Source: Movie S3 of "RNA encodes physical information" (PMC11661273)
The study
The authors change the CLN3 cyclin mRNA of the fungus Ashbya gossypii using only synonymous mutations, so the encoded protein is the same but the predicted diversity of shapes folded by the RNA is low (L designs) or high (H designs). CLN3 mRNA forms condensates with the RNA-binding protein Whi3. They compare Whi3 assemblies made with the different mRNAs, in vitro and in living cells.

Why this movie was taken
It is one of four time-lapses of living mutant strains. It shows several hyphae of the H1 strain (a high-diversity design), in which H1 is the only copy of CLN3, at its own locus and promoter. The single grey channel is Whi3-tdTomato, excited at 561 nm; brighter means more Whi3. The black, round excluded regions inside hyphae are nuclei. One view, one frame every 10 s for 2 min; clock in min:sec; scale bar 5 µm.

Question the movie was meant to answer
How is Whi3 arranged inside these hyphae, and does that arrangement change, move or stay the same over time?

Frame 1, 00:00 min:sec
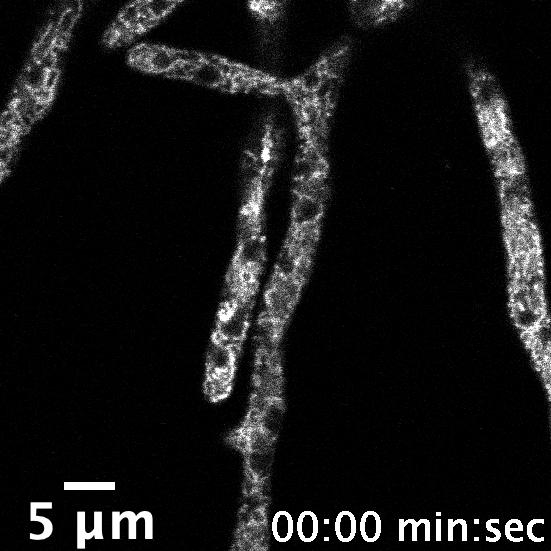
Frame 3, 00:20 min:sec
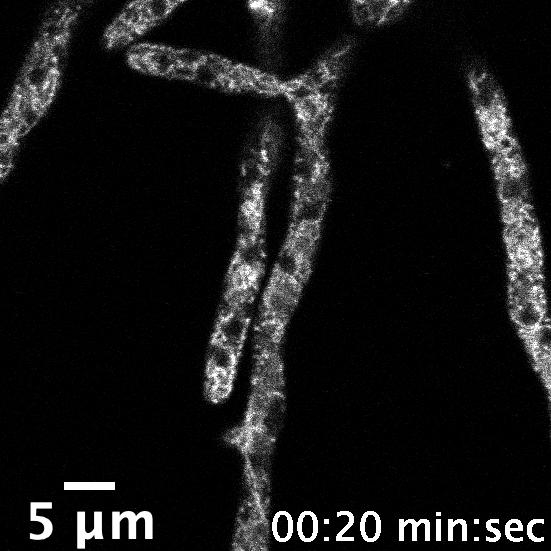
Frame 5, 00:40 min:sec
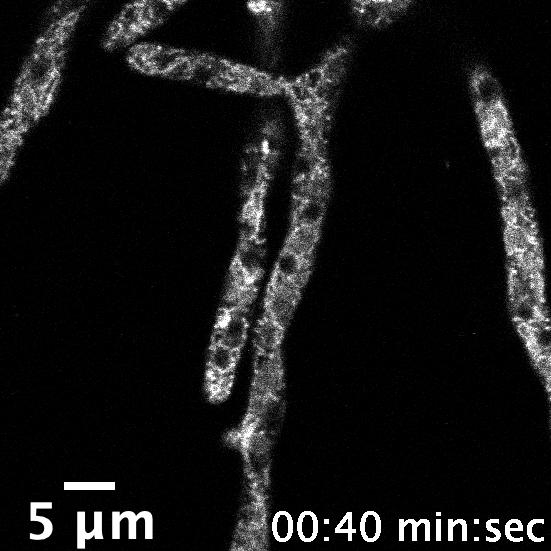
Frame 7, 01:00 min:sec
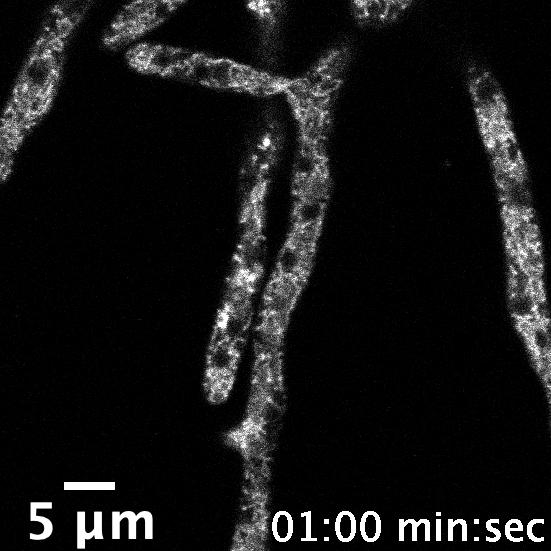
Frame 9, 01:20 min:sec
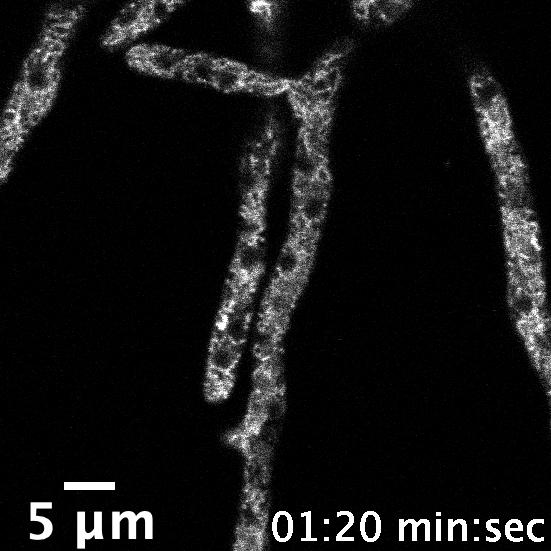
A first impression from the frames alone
Whi3 forms a continuous ER-like mesh with rims around nuclei rather than mainly discrete droplets. Seen: Whi3 strands join into a net, line stretches of hyphal edge and border round dark spaces in every frame. Established: Whi3 is usually described in Ashbya as forming discrete condensates with CLN3 mRNA, and budding yeast Whi3 is associated with ER. Inference: with the high-diversity H1 mRNA, Whi3 may wet or coat membrane, or form a percolated RNA-protein network, so synonymous RNA changes could shift the balance between droplet and surface-bound states. Cytoplasm squeezed between organelles could look similar.

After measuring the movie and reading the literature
Whi3 forms a cell-filling net, already reported
In fungal hyphae carrying a CLN3 message designed to fold into many shapes, the Whi3 protein forms a fine net rather than big droplets, as the source paper already reports from this same movie; the claimed bright rims around nuclei are no stronger than the ordinary texture.

What cannot be tested comes first: these files hold no ER marker, no free cytosolic protein and no wild-type movie, so membrane association of Whi3 is untested. The two indirect tests that could be run, rims at nuclei and lining of the hyphal edge, both came out against it.

The fine net itself is real in appearance. In H1, bright local concentrations hold only 8-19% of the signal in 9 of 9 segment-frames; H2 agrees in 8 of 9. L1 holds 22-33% in 10 of 10 and L2 38-43% in 3 of 3, seen as compact bodies. These are repeated views of three H1 segments and one field per strain, separately contrasted. The word 'continuous' is not earned: one slice was imaged, H1 solidity equals that of a random-texture surrogate, and although H1 strands join more than surrogate in 9 of 9, the L strains often do too.

Whi3 does not form demonstrable rims. Beside H1 nuclei it is higher than slightly further out in 45 of 69 instances, but only 4 of 69 exceed what rings on plain cytoplasm reach 5% of the time, and in H2 only 20 of 58 are higher. Intensity rises smoothly inward from the edge with no cortical peak. Eye-catching rims are therefore most simply ordinary strands bordering dark holes.

The best explanation is the authors': CLN3 with many possible shapes favours small, networked Whi3 assemblies, and low-diversity RNA favours large liquid bodies. Their reconstituted H assemblies branch without membrane. Cytoplasm squeezed between organelles may contribute much of the fine pattern, and because wild type shows some networks, the strain difference may be chiefly droplets gained in L. Transcript number is an unlikely main cause: H1 and L2 have similar CLN3 density in Fig S14.

The paper already says this. Its text describes cytoplasm-filling networks in H strains and calls wild-type networks likely ER-bound; Fig 3E shows this field, and Figs 3D and 3F show and score the strains. Fig 5 draws droplets versus mesh. Ma and colleagues had shown in 2021 that ensemble diversity predicts spheres versus meshes, and that a mesh need not intertwine with ER. Budding yeast Whi3 assemblies bind ER, so ER association in Ashbya remains plausible.

What would be left as new is that high-diversity RNA increases membrane wetting. Nothing measured supports it; I put it at 0.06. Some Whi3 papers in Ashbya could not be opened.

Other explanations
1) Cytoplasm squeezed between organelles, i.e. much of the H texture is diffuse Whi3. For: no rim beyond null, no edge lining, low contrast, solidity equal to surrogate. Against: joining above surrogate in 9/9 H1 segment-frames, and the authors see branching in vitro. No free-fluorophore control. About 0.3 as main source of the fine pattern.
2) The net is the default and L RNAs pull Whi3 into droplets, so the change is droplet gain in L. For: wild type shows some networks and about 30% of its hyphae score 'network' (Fig 3F, read by eye). Against: nearly 80% in H2. About 0.35; compatible with the best explanation.
3) Transcript dose. Fig S14B means, read by eye: L1 about 1.2, L2 0.8, WT 0.8, H1 0.75, H2 0.4 per um2, with wide overlap; the authors call them comparable. H1 and L2 are similar yet look different, which argues against dose as the main cause. About 0.1.
4) Increased membrane wetting: about 0.07.
5) Focus, noise or display artefact: about 0.03.

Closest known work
Nearest: PMC11661273 (source, opened): same movie and same network claim, ER suggested for wild type; nothing positive is left as new, only the negative rim and edge measurements. PMC7968931 (Ma et al. eLife 2021, passages opened): normalised ensemble diversity predicts mesh versus sphere condensates; TIS granules intertwine with rough ER, but ER intertwining is not needed for a mesh; differs in protein, human cells and 3'UTRs. PMC9917509 (passages opened): budding yeast Whi3 assemblies bind ER membranes; differs in species and state. PMC13537349 (passages opened): CLN3 binding-site mutations change Ashbya Whi3 condensates; no ER-mesh passage found. PMC10667521 (abstract only): dynamically arrested RNA in Whi3 condensates. PMC12992109, PMC9035128, PMC11372857: not in the open collection. Source reference 27 could not be identified.

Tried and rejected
Rims: first profiles suggested a small H1 excess; a matched ring null and edge correction removed it, so my earlier 'modest rim' statement is withdrawn. The earlier rim-angle fraction (0.55) had no null and is dropped. Component area fails to separate droplets from nets; joining above surrogate is not H-specific. Persistence at 120 s, zero shift: H1 0.44, H2 0.12, L2 0.02 (L1 undefined); best small shift: H1 0.60, H2 0.43, L2 0.41, L1 0.41, unrelated-tile null 0.32-0.34. H2 is hardly more persistent than the L strains, which does not support the 'static' description for H2, but drift, growth and noise are not separated, so no claim is made.

